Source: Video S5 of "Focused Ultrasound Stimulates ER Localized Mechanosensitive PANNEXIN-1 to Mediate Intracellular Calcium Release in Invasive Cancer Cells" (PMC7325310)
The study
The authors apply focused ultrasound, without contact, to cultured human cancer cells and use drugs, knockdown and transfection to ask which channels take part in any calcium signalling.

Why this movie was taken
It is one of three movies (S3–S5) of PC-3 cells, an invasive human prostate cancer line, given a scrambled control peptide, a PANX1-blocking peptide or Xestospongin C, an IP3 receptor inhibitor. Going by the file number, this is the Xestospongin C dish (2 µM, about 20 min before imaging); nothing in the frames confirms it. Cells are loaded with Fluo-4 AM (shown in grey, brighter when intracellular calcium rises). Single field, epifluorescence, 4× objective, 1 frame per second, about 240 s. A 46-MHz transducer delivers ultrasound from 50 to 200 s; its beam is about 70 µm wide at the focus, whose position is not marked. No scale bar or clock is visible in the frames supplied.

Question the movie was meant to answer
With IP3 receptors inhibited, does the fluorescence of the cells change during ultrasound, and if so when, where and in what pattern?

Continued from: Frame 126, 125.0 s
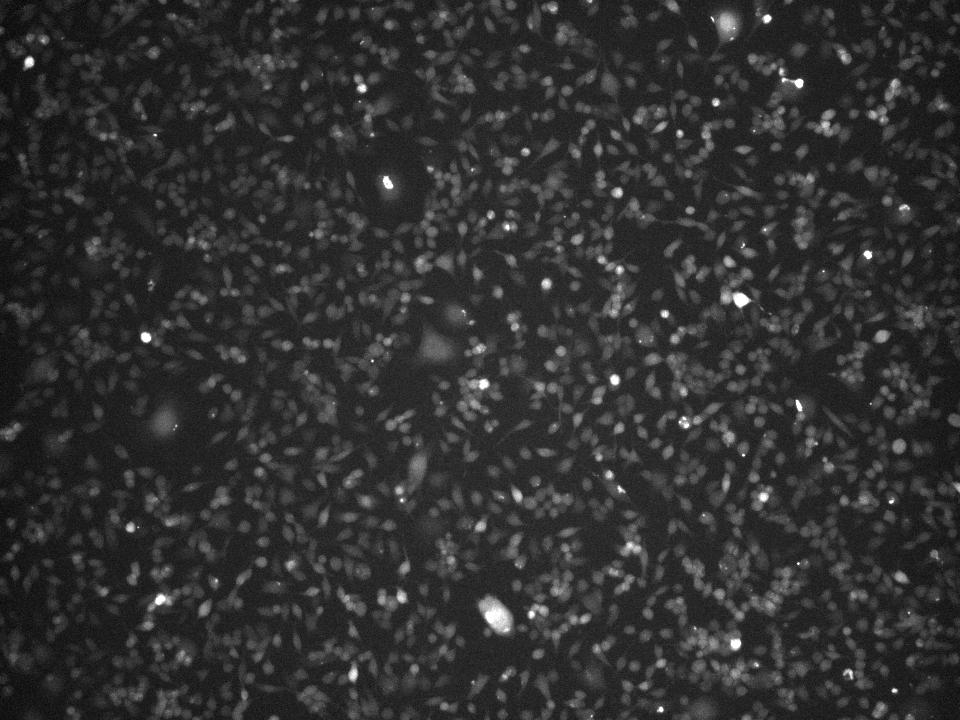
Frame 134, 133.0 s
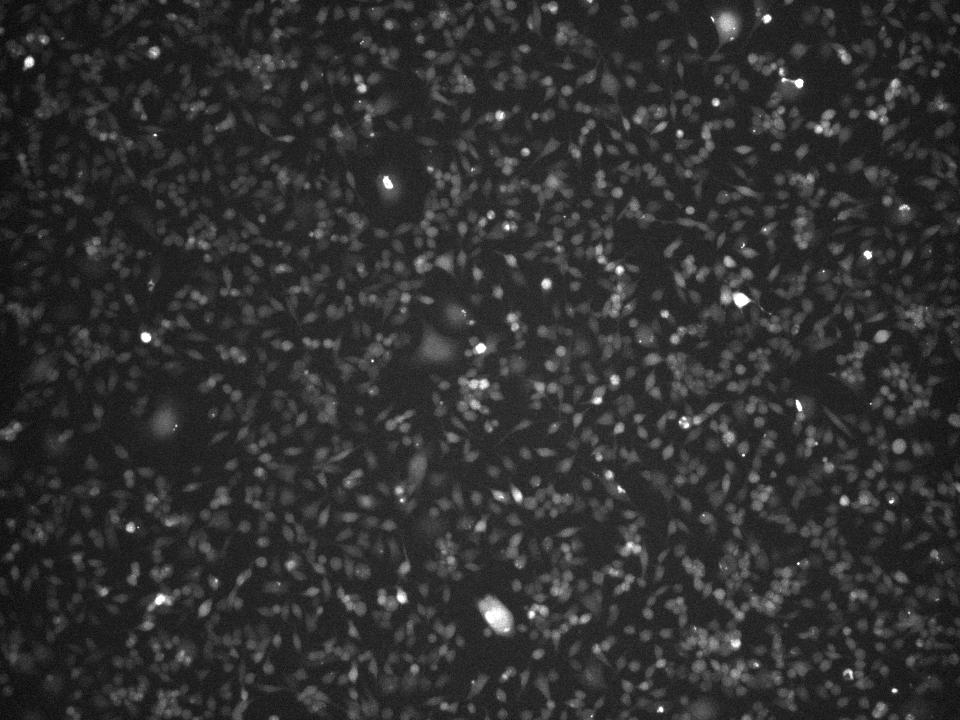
The PC-3 cells now show repeat firing and clearer neighbour-following. Just outside the central cluster, the very first responder fires again: its calcium jumps between 126 and 128 s and stays intense through 133 s, about a minute after its first rise. It had returned close to baseline in between, so its calcium source and its sensitivity had recovered.

In three places, a cell raises its calcium beside one that is already high. In the central cluster, the cell bright at 125 s is joined from about 128 s by a touching neighbour, which goes on rising through 133 s while the first begins to fade. Farther away, a bright rounded cell fades while the cell next to it rises at about 129–130 s, and a spindle-shaped cell gains an active neighbour over about 128–133 s.

A responding cell may therefore recruit an adjacent cell, probably through locally released ATP, since ultrasound waves in other PC-3 dishes did not need gap junctions (PMC5545605). Chance pairing remains possible in so dense a layer. Each relay seems to stop after one or two cells, and distant single cells still fire separately by 133 s. Short relays would fit weakened store release under Xestospongin C.

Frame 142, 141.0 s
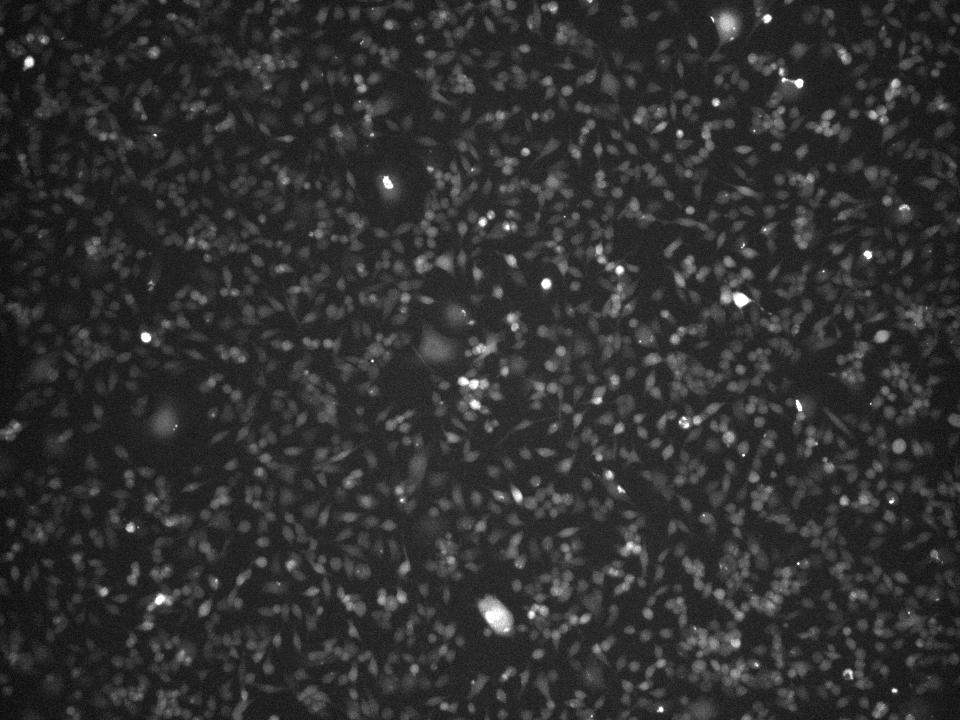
The central cluster of PC-3 cells now fires as a small group, the most coordinated response so far. Along one row of touching cells, calcium rises in order: the cell that was high at 125 s is falling, its neighbour has climbed since about 128 s, and the next cell, at the cluster's edge, follows over about 134–138 s. A fourth cell nearby rises over about 132–140 s, and three are bright at 141 s. The edge cell is the second responder of 74 s firing again, about a minute after its first rise. The first responder re-fired at 127 s, so the two repeat their original order, and their calcium source must have recovered.

That first responder fades from about 137 s and has lost more than half of its rise by 141 s. It was still high when the cluster cells rose, so it may have recruited them through locally released ATP, although ultrasound near the probable focus could have triggered them directly.

Farther out, a few closely spaced cells brighten from about 137 s, while several scattered responders recover. The group response strengthens the case for short-range relay and extends my limit of one or two cells, but it creeps over many seconds, most surrounding cells stay quiet and it does not become a wave. Partial IP3 receptor block fits, but so does limited ATP.

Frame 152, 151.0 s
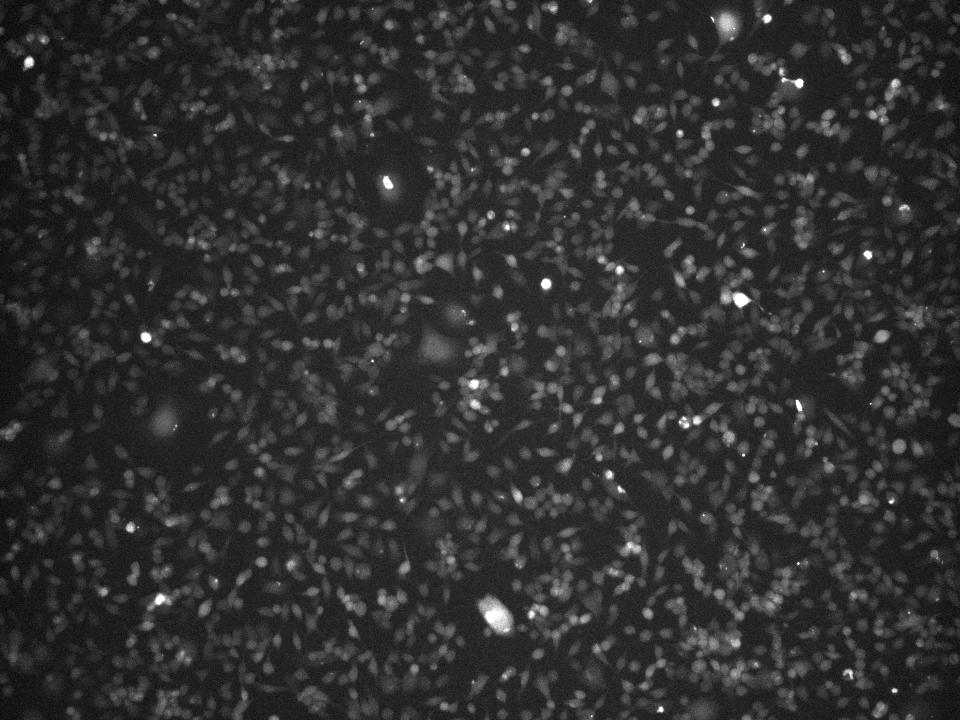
The PC-3 cells now balance recovery against new firing: about 7% of the cells still hold clearly raised calcium at 151 s, hardly less than at 133 s. The central cluster does not recover as a unit: the cell at its edge fades from about 142 s and is close to baseline by 150 s, a second dims more slowly, and a third is still bright at 151 s, well over 10 s after the group rose. Each cell therefore seems to set its own transient length, through its calcium supply and pumping. Farther out, the closely spaced responders and a spindle-shaped cell also fade.

Several new rises appear. A cell a few diameters from the cluster peaks around 143–144 s and fades over the next few seconds. Farther away, a cell beside a persistently bright, granular one rises slowly and is high at 151 s, and a handful of others fire singly. Short-range relay could explain the first, but the cluster's group response has not grown into a wave.

Strong rises are fewer than around 115–120 s, although ultrasound is still on. Receptor desensitization, ATP breakdown or poorly refilled stores could explain this.

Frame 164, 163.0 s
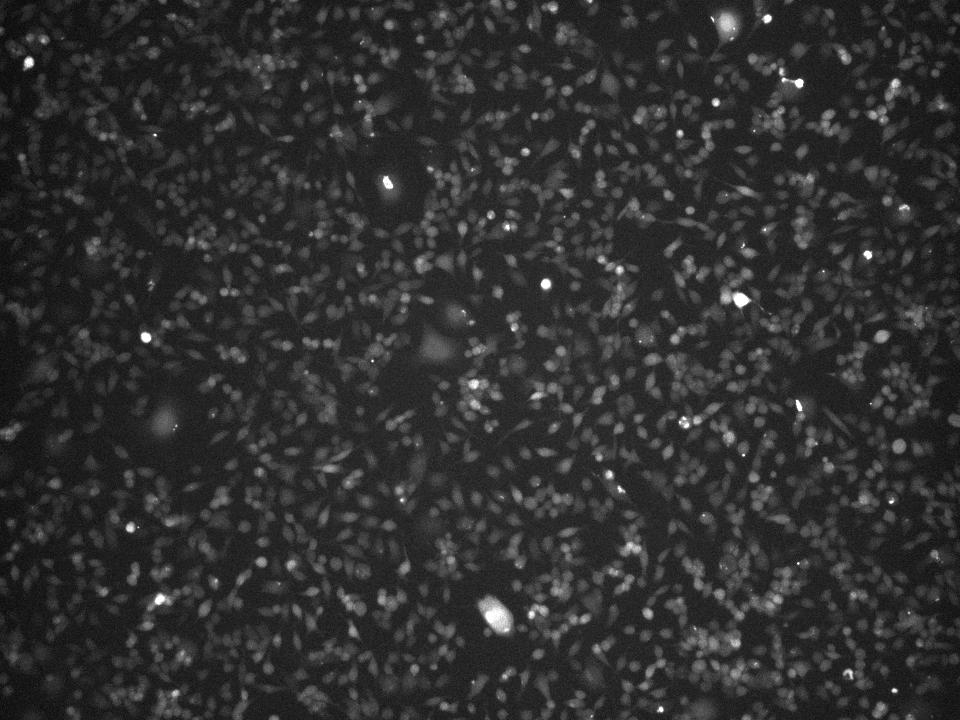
The PC-3 cells keep a reduced but steady calcium activity: about 7% are still raised, and new cells keep firing at roughly half to two-thirds of the peak rate, mostly far from the probable focus. In the central cluster, the last strongly bright cell dims only gradually and is still above its neighbours at 163 s, more than 25 s after the group rose, while the cell next to it fades sooner. The cell beside the granular one and a spindle-shaped cell below the cluster also return toward baseline.

The clearest nearby rise is in an elongated cell about five cell widths from the central cluster, which climbs over about 154–163 s with no following neighbours. Farther out, half a dozen or more scattered single cells rise strongly between 151 and 163 s.

The slow decay probably reflects continued calcium entry or weak pumping in that cluster cell; lasting injury cannot be excluded until it recovers. With the centre quieter than the periphery, cells near the focus may be desensitized or short of releasable calcium while the signal still reaches fresh cells. Partial IP3 receptor block could contribute, but an uninhibited dish may also tire.

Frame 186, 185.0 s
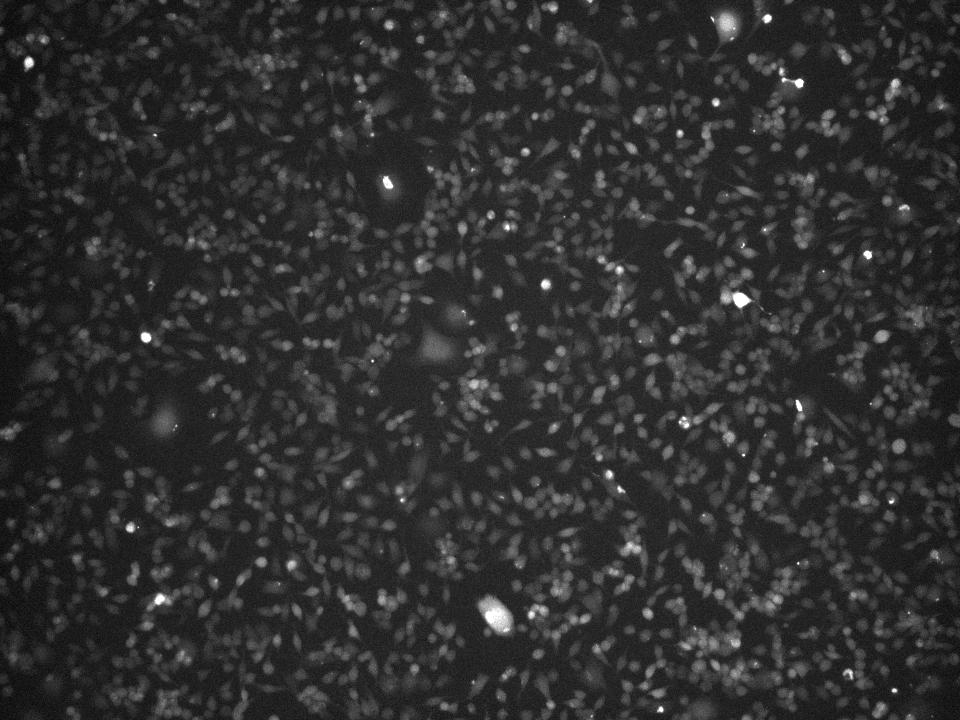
The PC-3 cells are quieter but not silent, with ultrasound still on: about 6% remain raised, and roughly ten cells per 10 s still start a rise, though few are strong. The last bright cell of the central cluster has lost more than half of its rise by 185 s, almost 50 s after the group rose. This slow recovery makes the lasting injury I raised earlier less likely, and points to prolonged calcium entry or weak pumping.

New activity is scattered and mostly peripheral, in single cells without following neighbours. Some are repeat responders: one that fired at about 86 s rises strongly again at 167 s and fades, and another, first active at about 105 s, rises again from about 173 s. Such cells can evidently restore their calcium source over a minute or more, so exhausted stores cannot be the general cause of the waning. One of the adjacent rounded cells that rose near 95 s is still high, with slow rises and falls, so its calcium supply has stayed open. ATP supply or receptor sensitivity may have fallen, and IP3 receptor block could add to this.

The bright rounded cell near the cluster, which rose over about 130–145 s, also dims slowly, probably a long transient being cleared.

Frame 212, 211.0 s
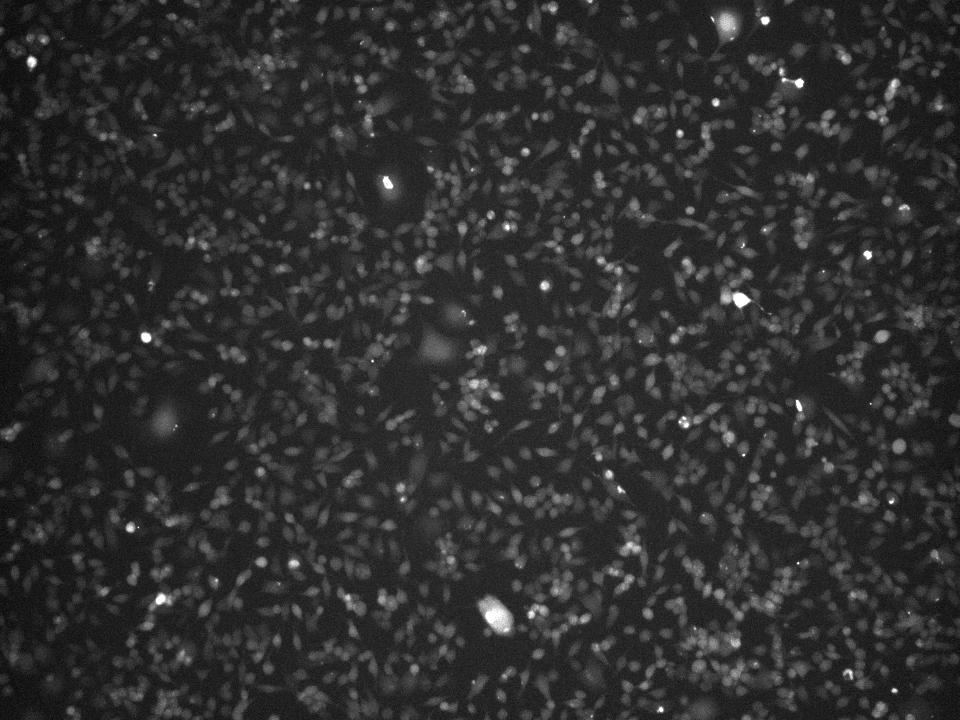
The PC-3 cells pass the end of ultrasound at 200 s without any abrupt change across the field: about 6% are raised just before it and 5% at 211 s, with no synchronous fall. One cell does change: the rounded cell that had stayed high since about 95 s loses roughly two-thirds of its remaining rise between 200 and 211 s, as if its calcium supply had just stopped. One cell could do this by chance.

Some activity carries over. The first responder, in the small group beside the central cluster, brightens from about 198 s for a third time, more weakly than before, and is still raised at 211 s, and one or two cells of the central cluster are slightly brighter. Several earlier responders elsewhere fire again at about 187–205 s, and one isolated small rounded cell rises from about 198 s and stays high. Because some of these rises begin before 200 s and continue after it, residual ATP or spontaneous firing is likelier than an off-response.

The bright rounded cell near the cluster keeps dimming across 200 s toward its earlier level, as expected of slow calcium clearance. The modest activity alone does not reveal IP3 receptor block.

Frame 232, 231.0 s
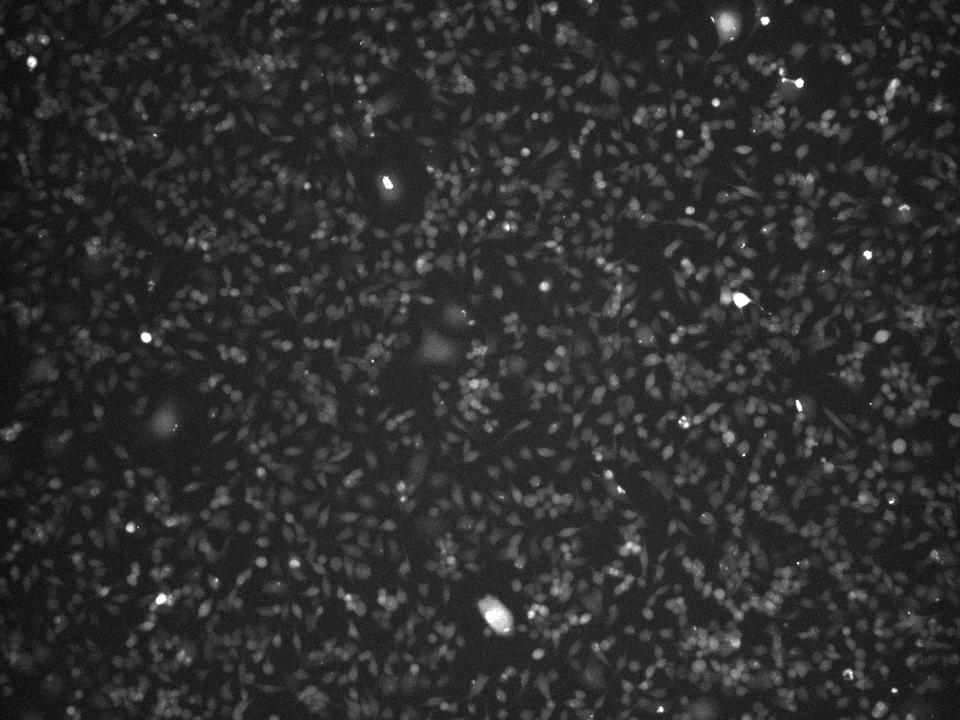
The PC-3 cells now settle toward resting calcium, about 30 s after ultrasound ended: the share of raised cells falls from about 5% at 211 s to 2%, and few new cells fire. The small group beside the central cluster loses the modest Fluo-4 rise it had at 211 s, most of it by about 221–224 s, and the central cluster's slightly raised cells also ease down. The rounded cell that had stayed high for about 100 s is back at baseline. A few isolated cells stay raised or climb slowly, with no neighbours following, probably spontaneously.

The fall is faster than the slow waning during ultrasound, so the stimulus was probably still sustaining part of the activity. The study's scrambled-peptide dish shows the same, from about 17% to 2% over these 20 s. Recovery also argues against widespread membrane damage, and the bright rounded cell near the cluster is almost back at its level after the onset shift.

Across the movie so far, strong firing began about 18 s into ultrasound near the probable focus, spread sparsely outward with short local relays, and waned before 200 s. About 18% of the cells responded during ultrasound, against about 72% in the scrambled-peptide dish. If Xestospongin C is present, it thinned and slowed signalling without abolishing it, as far as single dishes can show.

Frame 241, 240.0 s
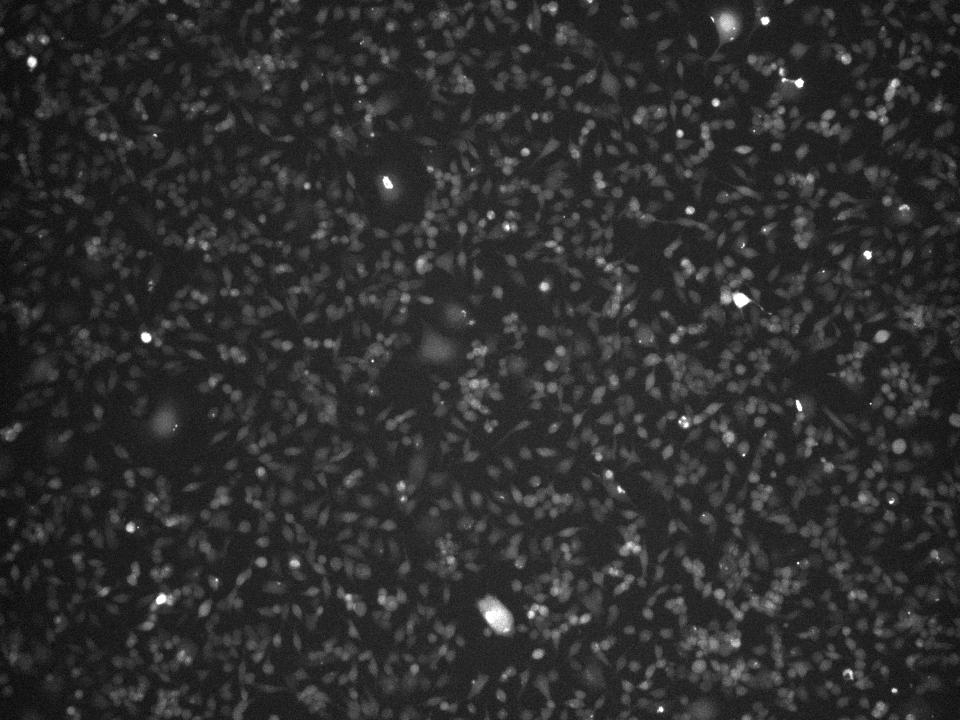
The PC-3 cells remain close to resting calcium to the end of the recording, 40 s after ultrasound stopped. Fluo-4 signal stays level in most cells, including the central cluster and the small group beside it, and no neighbours brighten in sequence. A few separate cells are exceptions: a distant spindle-shaped cell that had risen slowly during ultrasound climbs again and is still rising at 240 s, and an isolated small rounded cell stays raised. Such slow, solitary rises also occurred before ultrasound and are probably spontaneous. Elsewhere, clearance matches entry and leak, and any ATP left in the medium is apparently too dilute, or its receptors too desensitized, to restart firing.

This steady state supports the view that most responders recovered rather than being injured. Repeat firing during the recording shows that some cells could refill or restore their calcium source, but without a second stimulus this is unknown for the rest. Silence after 200 s does not itself reveal IP3 receptor block, since unstimulated cells were quiet at the start too. The evidence bearing on the inhibitor is the sparse, late firing during ultrasound, judged against the control dish.

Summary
PC-3 cells hold cytosolic calcium low by pumping, and Fluo-4 reports when entry or store release outruns it. The cells were quiet until about 49 s, apart from a few slow spontaneous rises. At onset, some forty loosely attached cells and bodies jumped outward from one point, a small group beside the central cluster, which marks the probable focus. The first strong rises came there and at the cluster's near edge, at about 67–76 s, and largely recovered by 87 s. From 83 s, scattered cells fired among silent neighbours, first mostly within about 15 cell widths of the focus, then farther out, a drift of roughly half a cell width per second. Recruitment peaked at about 90–120 s and the share of cells raised at any moment peaked near 8% at 130–140 s. The first two responders fired again at 127 and 136 s, with a short relay along the cluster. Activity waned through 150–200 s without stopping, with some distant cells firing a second time, then fell to about 2% of cells raised by 231 s. A diffusible signal such as ATP, reaching unequally sensitive cells with some local relay, is the likeliest explanation, but was not measured here.

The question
Yes, fluorescence changes during ultrasound. Strong rises begin about 18 s after onset at the probable focus (76 s), then appear in scattered cells at growing distance (87–117 s), with a small cluster response (141 s), continuing at a lower rate to 200 s. About 18% of cells respond: about half of those within 10 cell widths of the focus, but only about 7% of those beyond 40. The rises are staggered, mostly transient, and never form a continuous wave.

In the study's other PC-3 dishes, measured the same way, about 93% respond untreated and 72% with scrambled peptide, and the response starts earlier (1% of cells raised by 55–56 s, against 78 s here). The PANX1-peptide dish gives 30%, and the non-invasive HEK 293T dish only 3%. If this is the Xestospongin C dish, as the file order suggests, the response was strongly thinned and delayed but not abolished, as expected if store release amplifies it. The outward push at onset occurs in all four PC-3 dishes, so the stimulus was delivered in each, though its strength may differ. Each condition is one dish. Xestospongin C also blocked IP3-evoked release poorly in permeabilized DT40 cells (PMC4080982), so neither the thinning nor the remainder can be assigned to IP3 receptors from this movie alone.

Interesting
First, the same cells fire again. The first two responders repeat in the same order after about a minute, and several distant cells repeat after 70–100 s. Their calcium source must recover, so emptied stores cannot be the general reason for the waning; desensitization or falling ATP supply is more likely. I am confident of the repeats, not the cause. A second ultrasound period after rest, with added ATP as a separate test, would help.

Second, transient length varies widely, from about 10 s to about 100 s. One rounded cell stayed high from about 95 s, rising and falling slowly, and dropped to baseline within about 25 s of ultrasound ending, which hints at entry sustained by the stimulus. This is one cell. Switching ultrasound off at different times, and in calcium-free medium, would test it.

Third, responders are sparse and unequal, some firing beside silent neighbours even near the focus. They may differ in purinergic receptors, cell-cycle state or drug uptake. I am fairly sure of the pattern, unsure of the reason. Repeating stimulation, then staining the same cells for receptors, would show whether responders are a stable subset.

